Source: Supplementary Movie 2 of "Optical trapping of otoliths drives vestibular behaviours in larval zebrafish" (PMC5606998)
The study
The authors use a focussed 1064 nm infrared laser (an optical trap) to apply force to the utricular otoliths, about 55 µm across, in living, stationary larvae. They film the tail and eyes to test whether this acts as a fictive vestibular stimulus.

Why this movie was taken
It is part of a test of different laser powers. A 6-day-old nacre mutant larva (Tupfel long fin strain) is held dorsal side up in 2% agarose, with the agarose around the tail removed as far as the swim bladder. The trap is aimed at the lateral edge of the left otolith. The greyscale view comes from the tail camera; there is no fluorescent marker. The head is at the top and the tail points down. Title cards separate successive parts, one for each of four powers; Part 1 is 600 mW and Part 2 is 400 mW. In the protocol the trap is on for 1 s, with 9 s between trials. No clock or scale bar is visible in the frames supplied. It is not stated whether the image is mirrored.

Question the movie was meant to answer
Does trapping one otolith affect the position or movement of the tail, and does any effect depend on laser power?

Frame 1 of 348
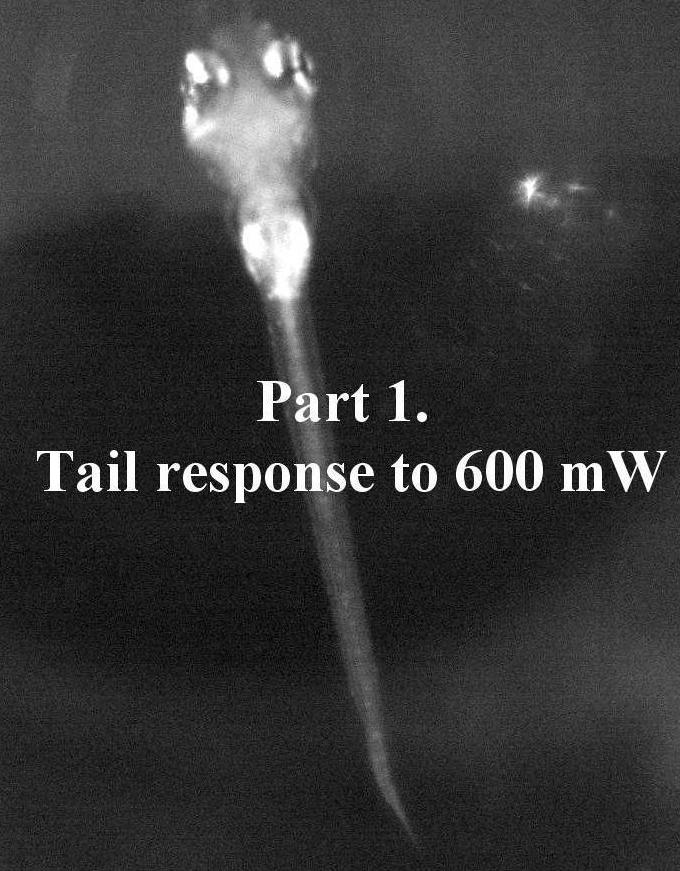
The larva's balance system is being probed from sensor to muscle. In each ear, the utricular otolith, a dense calcium carbonate stone, rests over a patch of hair cells. When the head tilts or accelerates, the stone lags or slides, deflecting the hair bundles and gating their transduction channels. From other work, vestibular ganglion neurons carry this signal to the hindbrain, where circuits including vestibulospinal neurons drive spinal motor neurons and the axial muscles, while a parallel path moves the eyes. At six days the semicircular canals are still too small to work well, so the utricle dominates. Here the trap will push or pull the left stone while the head stays still, asking whether a one-sided otolith signal is enough to recruit the tail, and at what power.

The agarose restrains the head, with its two eyes, and the trunk to the swim bladder, the bright paired-looking structure behind the head; the tail beyond is free to bend. That tail now extends almost straight, leaning slightly to one side of the head axis, with a small bend near its tip. It shows no strong C-bend or swimming wave, so the axial muscles are probably near rest. This posture is the baseline; one frame cannot exclude slow movement, and the lean may simply reflect mounting.

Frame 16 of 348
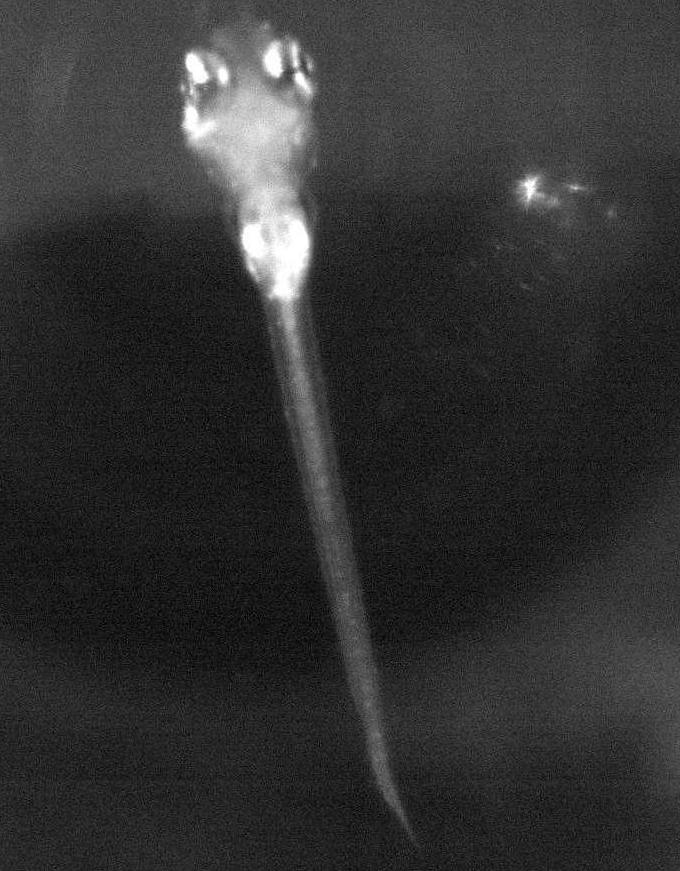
The motor system is probably still at rest. From just behind the swim bladder to the fine bend near its tip, the tail holds the same line as before, and the eyes and head have not visibly shifted. The persistent lean therefore looks like a resting or mounted posture rather than one phase of a swim cycle, in which body waves would alternate sides tens of times per second. Steady, weak muscle tone could also hold it, and passive and tonic causes look the same here.

No trap-on marker is visible, so this cannot be read as a failure to respond to 600 mW. Most likely the left otolith has not yet been pushed, and the hair cells are signalling only their resting, gravity-set level on both sides. The title card lies over one repeated image, so the larva is really seen at only two moments, and a brief movement between them is not excluded.

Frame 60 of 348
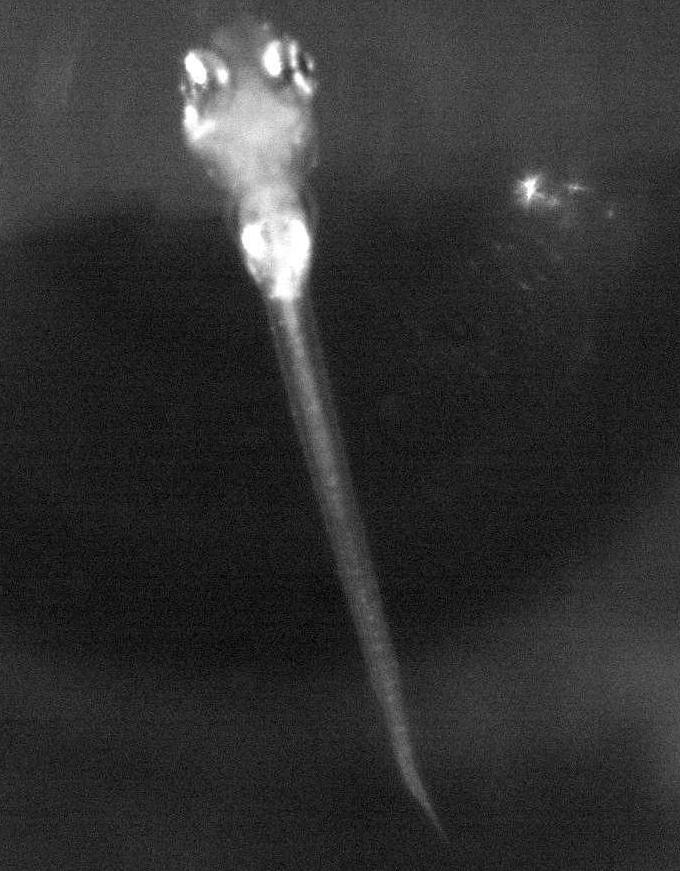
Pushing on one otolith recruits the tail, fins and eyes together. The larva stays at rest until the 600 mW marker appears over the left ear. Within a frame or two its tail swings to the opposite, right side, bending from just behind the swim bladder, until its line has turned by roughly 8 degrees. Right-side trunk muscle is probably shortening. From other work, rolling a head-fixed larva left-ear-down also deflects its tail right, through the tangential nucleus and midbrain reticulospinal neurons to trunk muscle near the swim bladder (PMC10006170), so the push may mimic such a tilt.

A short swim bout rides on the bend. The rear tail reverses direction several times early in the push, while left and right pectoral fins open in turn, each against the tail's swing, as in larval slow swimming (PMC3281131). The frames probably undersample these beats. There is no large C-bend of the startle kind.

Reflections on both eyes shift at onset and stay shifted while the skull between them does not move, which fits a held eye rotation, probably the vestibulo-ocular reflex.

Once the marker goes, the tail starts back almost at once, then slows, and is still right of its starting line. Declining motor drive or tissue recoil could explain this. One trial cannot exclude laser heating.

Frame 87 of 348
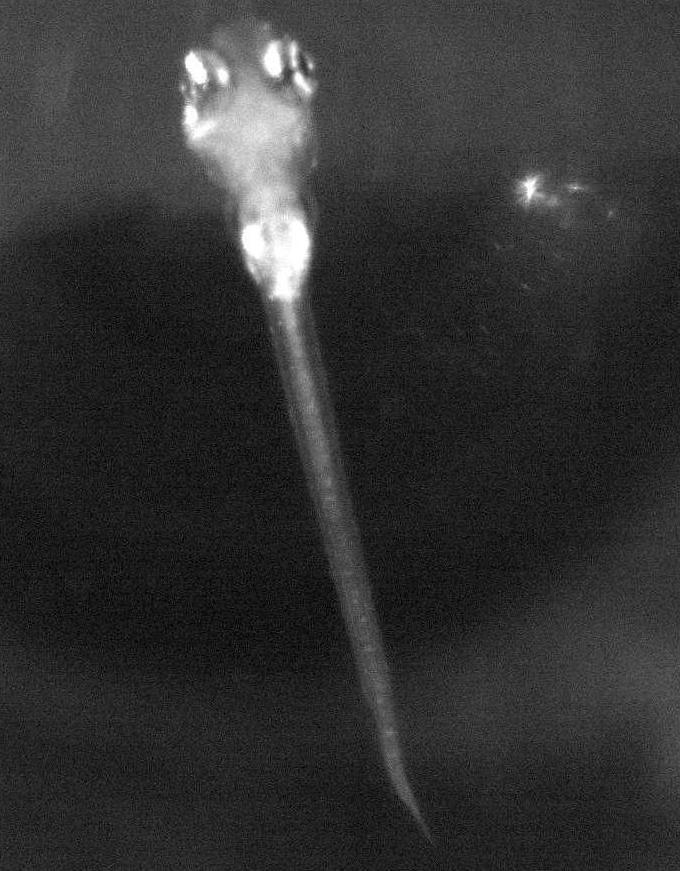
The tail is still relaxing from the 600 mW push. With no trap marker showing, it keeps creeping back from the right toward its starting line. The shift grows from almost nothing behind the swim bladder to its largest at the tip, so a shallow bend spread along the tail is unwinding. The small hook near the tip persists, as it did at rest, so it is probably posture rather than response. About a fifth of the bend is still left at the end.

The return goes one way, with no overshoot or visible side-to-side beats, so the swim bout seen at onset has not resumed. Its slowness weakens simple elastic recoil, which should be over soon after the muscles relax. More likely, weak tonic drive to right-side axial muscle, perhaps mainly slow fibres, is fading. This could reflect lingering activity in hindbrain or spinal circuits, or a left otolith still settling over its hair cells; viscoelastic tissue remains possible.

The eyes also drift only part of the way back while the head stays still. A slow return shared by eye and tail muscles favours a source upstream of both, in the ear or hindbrain, over tail mechanics alone.

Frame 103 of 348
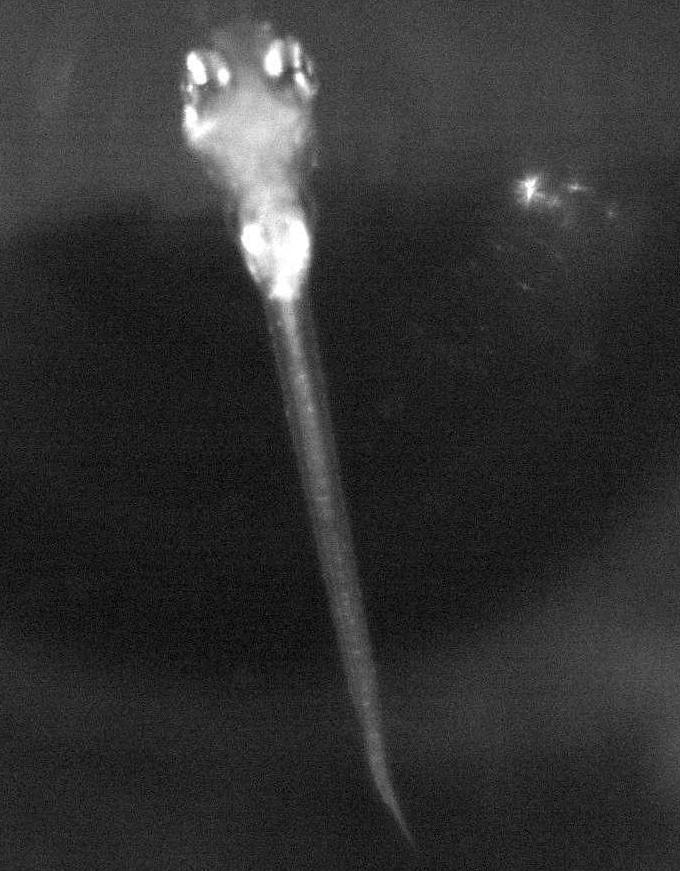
The larva is probably back in its resting state, ready for the weaker 400 mW push. The tail already lies further left than at the end of the 600 mW part, on or just left of its line before that push. The shift falls at the cut between trials, over an unknown time, so its abruptness says nothing about how fast the muscles moved. If the trials were filmed in this order, the remaining right bend unwound fully during the gap, as right-sided motor drive faded. That would make the response reversible, with no lasting change from the push or from heating. The eyes have also moved back across the cut, close to their earlier pose, so both motor outputs recovered.

The title card lies over one repeated image, so steadiness is shown only by its match with the single live frame after it. Both show the same line and small tip hook, with no swimming or strong left-right imbalance in muscle drive. No trap marker is visible, so the left otolith is probably not being pushed and both utricles should be signalling only gravity. This posture, rather than the end of Part 1, is the baseline for judging the 400 mW response.

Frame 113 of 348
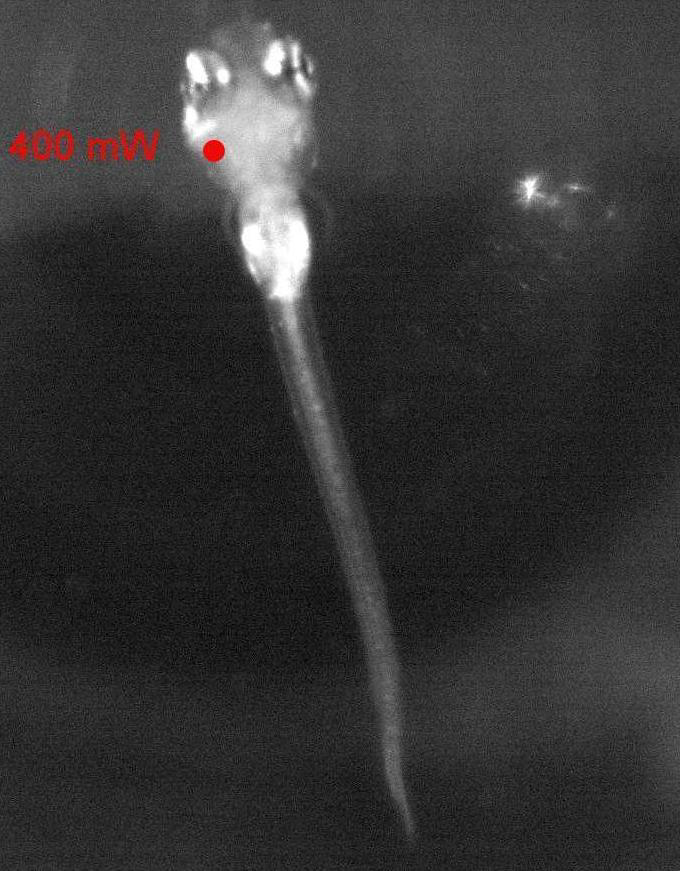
The 400 mW push also recruits the tail, again toward the right, away from the trapped left otolith. The larva is still in the first marked frame, begins to move in the next, and then swings its whole tail right while trunk and head stay still. That brief delay fits a path through hair cells, hindbrain, spinal cord and muscle, but without a clock it cannot rule out heating.

The tail is now bowed: its middle has gone on further right, while the end, which had first moved right with the rest, has slipped slightly back. A passive end dragged through water would lag but should not reverse, so a bend travelling tailward, as in swimming, is more likely, though one reversal is little to go on.

The right pectoral fin has opened, on the side away from the lagging tail end, and the left has lifted slightly. From other work, larvae open each fin as the tail bends the other way in slow swimming (PMC3281131), which supports the start of a small swim. Reflections on both eyes have shifted too, so the eyes are probably rotating, beginning with the tail. The bend is still developing, so its size cannot yet be compared between powers.

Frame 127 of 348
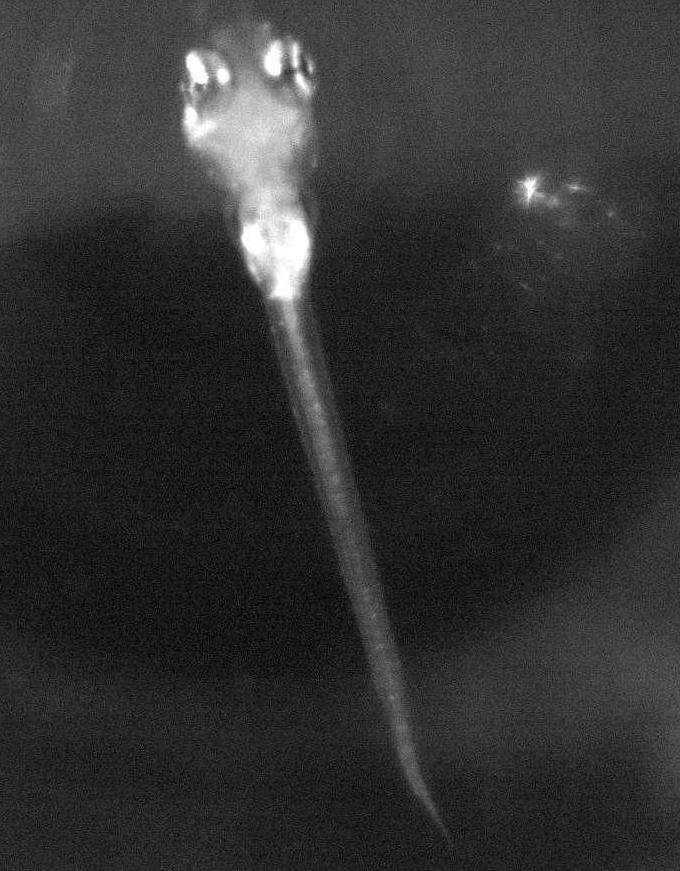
The larva turns the fast right swing into a held posture, so the 400 mW push evokes a brief swim-like start and then a sustained drive. Soon after the last view the trailing tip catches up, the mid-tail falls back from its first excursion, and the tip makes one small leftward reversal before settling. The left pectoral fin opens as the tail end swings right, opposite to the fin that opened before, and both then fold. This is about one weak swim cycle, smaller and shorter than the bout at 600 mW.

The tail then stays angled right from behind the swim bladder, its line turned by about 4 degrees, less than half the bend at 600 mW, with slow rightward creep of the tip until trap-off. The hold probably reflects steady right-side muscle activity, fed by hair cells that keep signalling while the left stone stays displaced. The eyes have also reached a new position and hold it, as a sustained utricular signal should make them do.

The marker has just gone, yet neither tail nor eyes have clearly started back. Persistent circuit activity or slow muscle relaxation could explain this, and residual heat is possible.

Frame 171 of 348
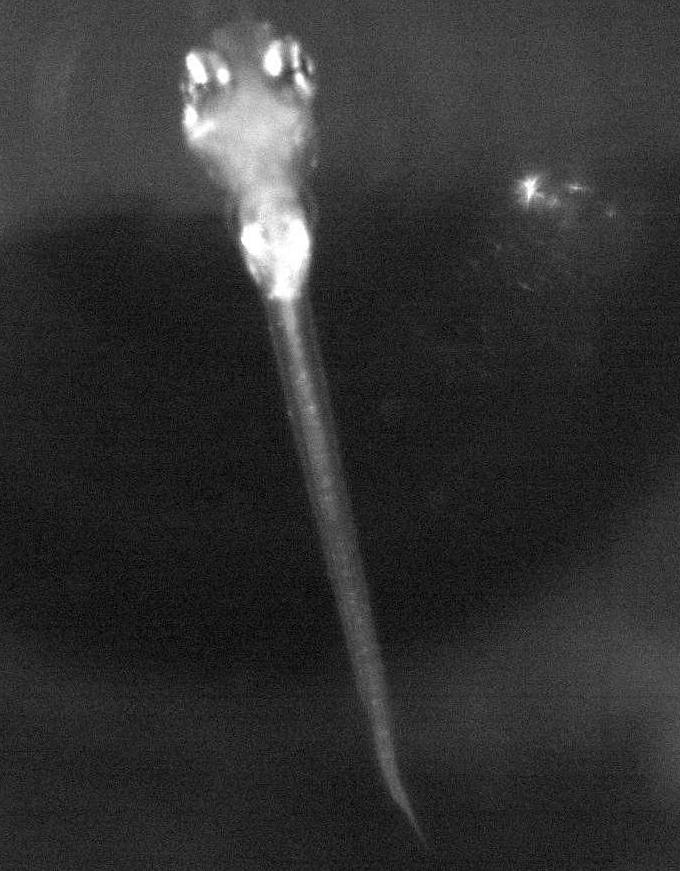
The larva is letting go of the rightward bend now that the left otolith is free. The tail starts back soon after the marker disappears, so the hold noted just after trap-off was brief. It moves left quickest at first, then ever more slowly, and is almost still by the end. The shift is largest at the tip and negligible at the swim bladder, as a shallow bend relaxing along the tail would give.

This return outlasts the push itself and shows no overshoot or alternating beats, repeating the pattern after 600 mW. Drive to right-side axial muscle is probably decaying as the utricular signal returns to rest and hindbrain or spinal activity runs down; slow recoil of muscle and connective tissue could add to it. Heat around a stone this small should dissipate within a fraction of a second, so lingering local warmth is a weaker explanation, though heating could still have triggered the bend.

The tail has not regained its baseline: about a third of the bend remains. The eyes too have come only about half-way back. Eye and tail muscles therefore share a slow recovery, which points to a common signal from the ear or hindbrain as well as to tissue mechanics in the tail.

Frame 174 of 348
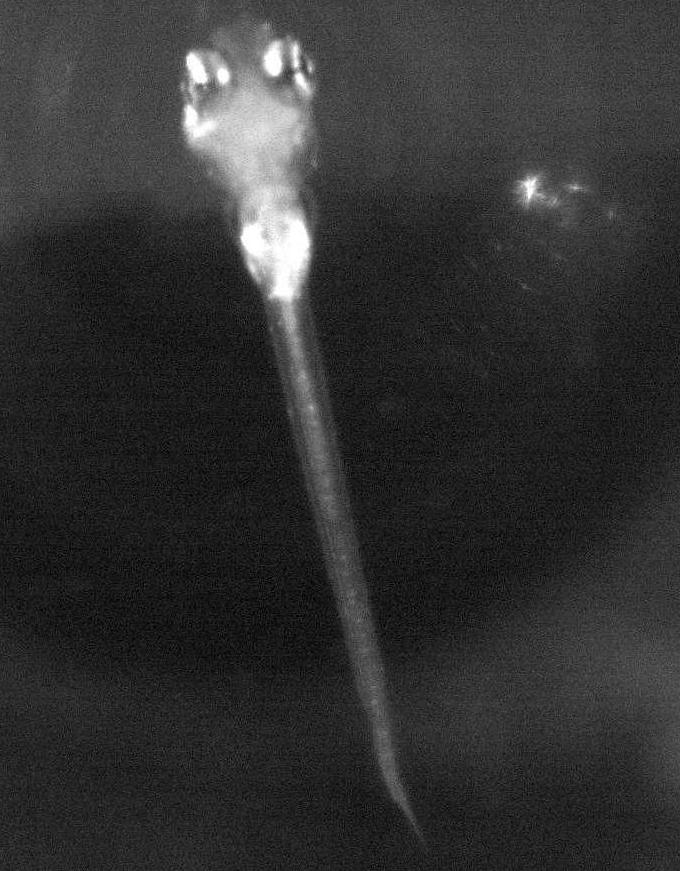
The tail has all but stopped moving, so the response to the 400 mW push is in its slow last phase. From the swim bladder to the tip hook the body line holds steady, with any leftward creep too small to separate from frame-to-frame flicker. The head and eyes are equally still, and no trap marker is showing.

This is what the flat end of a slowing return should look like, with left and right axial muscle drive probably nearing balance and the left utricle back to its gravity-set signal. The interval is only three frames, though, so a very slow remaining drift would be missed. The tail is resting with a small rightward offset, about a third of the bend it held during the push, rather than on its starting line. Weak right-sided tone, or tissue that has not finished recoiling, could hold it there.

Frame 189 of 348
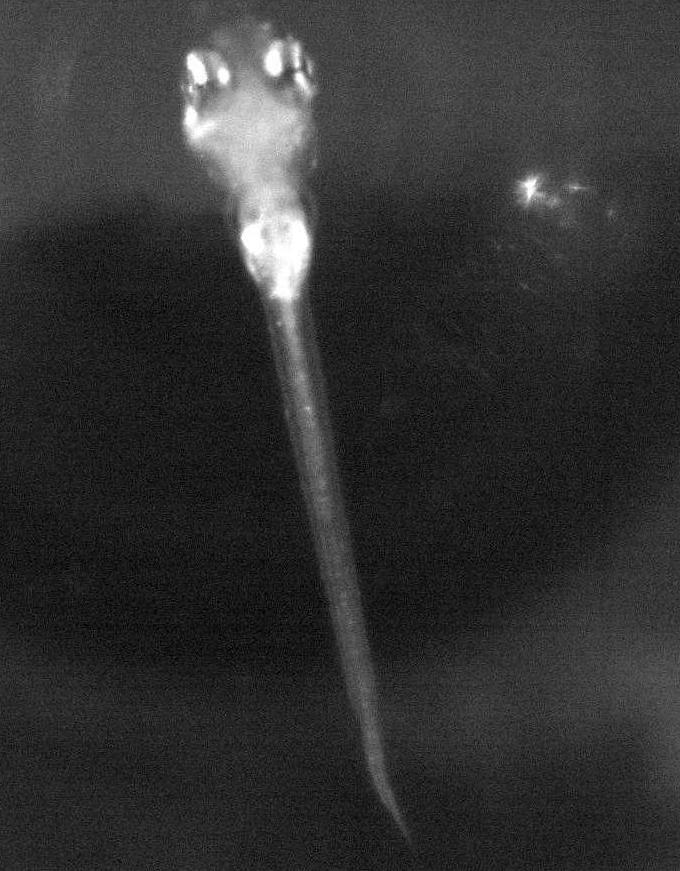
The larva has probably returned to rest before the weaker 200 mW push. At the Part 3 card the tail lies left of where it ended the 400 mW part. The offset is negligible at the swim bladder and grows toward the tip, as a residual bend would give, and the tail is now back on, or just left of, its line before that push. If the trials ran in this order, the third of the bend that was left relaxed unseen during the gap. The same shift followed 600 mW, which suggests slow but complete recovery.

The card and this frame carry one and the same still image, so they show a posture and cannot show that the tail is holding still. No trap marker is visible, so both utricles are probably sending only their gravity-set signal. The eyes have also returned most of the way across the cut, while the head is unchanged. This posture is the provisional baseline for judging 200 mW.

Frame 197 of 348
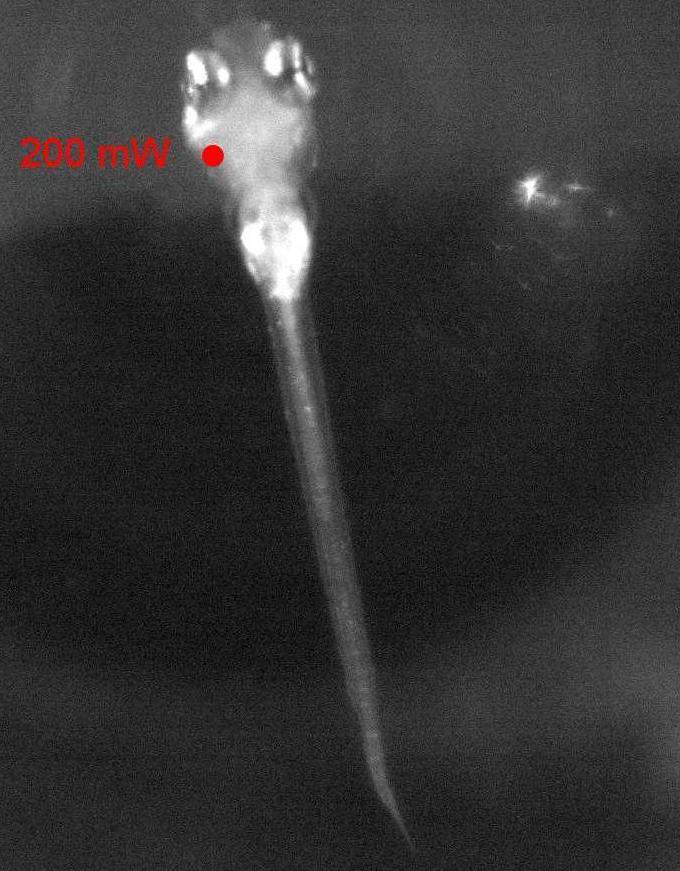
The 200 mW push has only just begun, and the tail has not yet answered. The larva holds its resting line from swim bladder to tip hook up to the moment the marker appears over the left ear, and still holds it in that first frame. The head, eyes and faint arcs beside the swim bladder are equally still.

This steadiness confirms a quiet baseline, with no spontaneous swimming or residual drift large enough to be mistaken for a response. The silence at trap onset says nothing yet about power: at 400 mW the tail also stayed still briefly after the marker appeared. The left stone is probably already being pushed, but a weaker force should deflect the hair bundles less, so the signal may take longer to recruit right-side axial muscle, or may recruit it only weakly. Whether 200 mW is enough depends on what the tail does while the trap stays on.

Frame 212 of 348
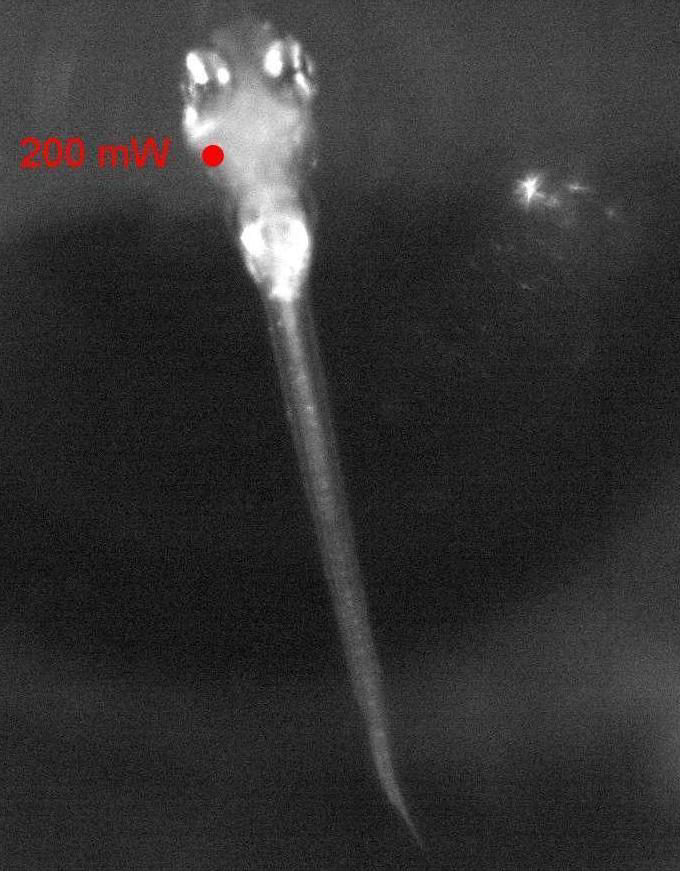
The 200 mW push is enough to recruit the tail, but only weakly. From the frame after trap onset the larva shifts its tail to the right, away from the trapped left otolith, turning its line by only about 1 degree. The shift is nearly nil behind the swim bladder and largest at the tip, so a shallow bend is probably spread along the tail by a small rise in right-side trunk muscle drive. The bend peaks within a few frames, then sags by about a fifth while the marker stays on. Head-fixed larvae held at a constant roll tilt likewise let part of their bend go (PMC10006170), so hair-cell or circuit adaptation is plausible.

The early start weakens my suggestion that a lower force would delay recruitment. Instead, it seems mainly to shrink the bend and remove the swim: the bow, tip reversal and fin strokes of the 400 mW response are missing. The weaker push probably deflects the hair bundles less, so fewer motor neurons are recruited or they fire more slowly. Laser heating would also fall with power, so grading alone does not exclude it.

The eyes rotate again, by perhaps a third of their movement at 400 mW, and hold. Eyes and tail thus weaken together, as outputs of one utricular signal would.

